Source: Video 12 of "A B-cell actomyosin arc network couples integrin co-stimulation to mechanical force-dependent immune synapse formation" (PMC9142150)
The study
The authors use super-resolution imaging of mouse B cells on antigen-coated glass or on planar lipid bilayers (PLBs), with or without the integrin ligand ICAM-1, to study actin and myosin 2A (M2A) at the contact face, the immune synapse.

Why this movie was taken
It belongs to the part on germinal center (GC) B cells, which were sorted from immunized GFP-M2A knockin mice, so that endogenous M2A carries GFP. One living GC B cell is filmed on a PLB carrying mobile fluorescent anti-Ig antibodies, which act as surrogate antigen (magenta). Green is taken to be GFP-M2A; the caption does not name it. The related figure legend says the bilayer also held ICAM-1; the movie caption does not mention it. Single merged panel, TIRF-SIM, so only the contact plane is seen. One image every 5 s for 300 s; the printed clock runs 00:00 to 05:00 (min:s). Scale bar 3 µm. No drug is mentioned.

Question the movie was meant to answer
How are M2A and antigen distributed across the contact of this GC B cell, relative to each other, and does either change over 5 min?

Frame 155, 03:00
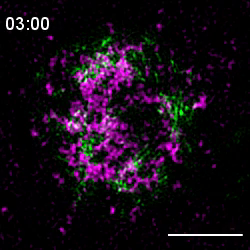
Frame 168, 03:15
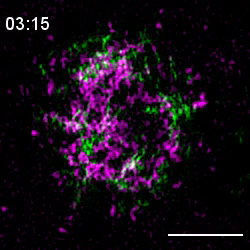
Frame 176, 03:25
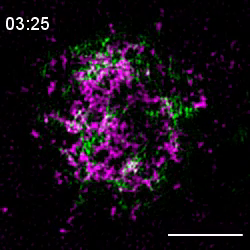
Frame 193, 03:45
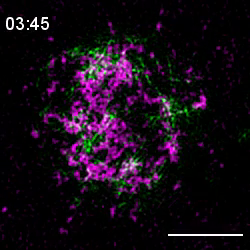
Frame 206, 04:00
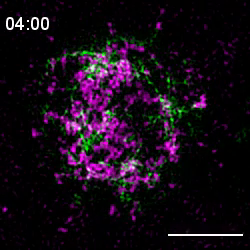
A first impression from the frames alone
M2A strands drift inward while the neighbouring antigen clusters stay in place. Frames: a thin outer M2A strand appears along a nearly empty margin around 02:50. It can be followed inward until two roughly parallel tracks run to the rim node from about 04:05 to 04:40. Over the same interval the dense region, antigen chain and outlying cluster do not follow. Earlier measurements in the notes gave about 2-6 nm/s for M2A and less than 0.1 µm of movement for the main clusters. Established knowledge: actomyosin arcs in naive B cells and T cells can sweep receptor clusters inward. Inference: in this GC cell the arcs may slip past antigen, the clusters may be held by bilayer or cortex, or the arcs may lie too far above the membrane to engage them. Successive assembly farther in could also mimic drift.

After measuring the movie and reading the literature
Myosin strands slide past parked antigen clusters
In the one germinal center B cell where this could be measured, thin strands of the motor protein myosin 2A glide toward the middle of the contact face and pass antigen clusters that mostly stay parked, although about one cluster in ten does move inward.

This rests on one cell. The cause is untested: there is no actin channel, drug or axial information here, and my tracker failed to recover the known antigen sweep in Video 10.

B cells that meet antigen on a fluid membrane usually gather it at the centre of the contact. The source paper argues that rings of actin and myosin 2A (M2A) sweep antigen inward in naive B cells, and that germinal center (GC) cells probably do likewise. The first reader noticed that in this GC cell M2A strands seemed to move while antigen did not.

The pixels agree. Kymographs show M2A as continuous slanted lines. The outer strand seen from about 02:50 travels roughly 0.4-0.9 µm inward at 3.5-7.75 nm/s. The inner track is a different strand. New strands appearing farther in without translation are not what the kymographs show, although turnover within a moving strand cannot be excluded.

Antigen behaves differently. Over the outer contact, M2A puncta move inward at a median 1.9 nm/s and antigen at 0.13 nm/s; reversing time flips the M2A sign and shuffling abolishes it. Spots outside the cell show almost no drift. Local M2A and antigen velocities are uncorrelated. Of four encounters examined, chosen by eye, three clusters stay put as a strand passes and one moves inward beside the strand.

Several measurements go the other way. Nineteen of 199 antigen tracks move inward faster than 2 nm/s; they are dimmer. An antigen feature near the rim moved about 250 nm in the first 100 s, and two margin features moved inward at 4-5 nm/s before parking. So coupling is weak or selective, not absent, and some clusters are free to move at times.

In the other GC bilayer cell antigen is nearly static, but M2A is too sparse to test slip. Naive antigen, measured the same way, moves inward about ten times faster, except in the outermost ring, where it too is nearly still. My estimators read below published naive speeds, so only like-for-like comparisons are used.

The best reading, an inference, is frictional slip past clusters that are held. The holder could be the cell, through pod-like protrusions proposed for GC cells, or immobile bilayer patches, since static spots exist outside the cell. A mature, filled synapse may contribute.

Neither part is new alone. The source paper mentions slip in naive cells as uncommon; another group reported nearly immobile receptor clusters in GC cells; T-cell actin flows past trapped clusters. What is left is both motions measured together in one GC cell. During these five minutes the movie shows little ongoing centralization; it says nothing about how the antigen got there.

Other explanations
1. Clusters stuck to an immobile part of the bilayer (about 20-25%, more for isolated margin clusters). For: immobile spots outside the cell (0.4-0.6 per µm² lasting 150 s or more, against 1.3-2.0 under it; the outermost move least, 51 nm). Against: higher density under the cell; antigen at s=7 appears to move and then park before the strand passes (identity through the pause inferred); bleached PLB regions typically recovered within 60 s in the paper.
2. Mature synapse, antigen already collected and merged (about 15%, overlaps with the best explanation). For: the authors call this cell 'centralized'. Against: isolated margin clusters are passed too; naive antigen tracks starting late in Video 9 still move at about -2 nm/s.
3. Strands lie above the clusters without contact. Not testable in TIRF-SIM without axial data.
4. Successive assembly farther in (about 5%). Against: continuous slanted lines, puncta tracked for 45 s or more, sign reversal under time reversal. Strands flicker, so filament turnover during the drift is not excluded.
5. Drift, bleed-through or contrast artefact. Unlikely: static outside spots, channels behaving differently in the same frames, flat intensity. Local bleed-through where magenta and green overlap on a strand is not excluded (s=-21 after 215 s).

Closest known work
NEAREST: PMC9142150 (source, opened): names slip of arcs past clusters in naive cells and calls it rare; does not quantify GC antigen motion. PMC8236648 (opened in part): most Fab'-BCR microclusters in mouse GC B cells on a Fab' bilayer 'barely moved' and were 'relatively immobile', with pod-like protrusions stopping clusters merging.
LEFT AS NEW: both motions measured together in 1 GC cell, with strands passing clusters that stay.
PMC2912367 (opened in part): T-cell actin slows over mechanically trapped TCR clusters (58 vs 88 nm/s), then regains speed; frictional coupling. Differs: T cell, actin, artificial barriers.
PMC12936205 (opened in part): 'slip' of actin waves past TCR clusters in WASP-/- T cells.
PMC6917489 (opened in part): B-cell actin foci, linear filaments and myosin IIa, pertaining to naive and memory cells.
PMC5560663: abstract opening only. Nowosad 2016 and Kwak 2018 did not appear in the searches and were not read.

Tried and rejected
Ridge followers jumped between features; replaced by line fits, some of which also locked onto neighbours (M2A fits at s=-28, 7 and 14 near -12 to -14 nm/s, antigen at s=14 190-300 s) and were not used. Whole-frame green registration gave false shifts because the pattern changes. Video 10 as positive control failed: antigen median 0.3 nm/s over 21 tracks. The estimators read lower than the paper for Video 9 (about 1.3-4.7 vs about 17 nm/s in the pSMAC), so fast movers are undercounted; a track-linking bias toward slow spots could enlarge the static share. Brightness did not predict antigen speed overall (Spearman -0.05, p=0.49).

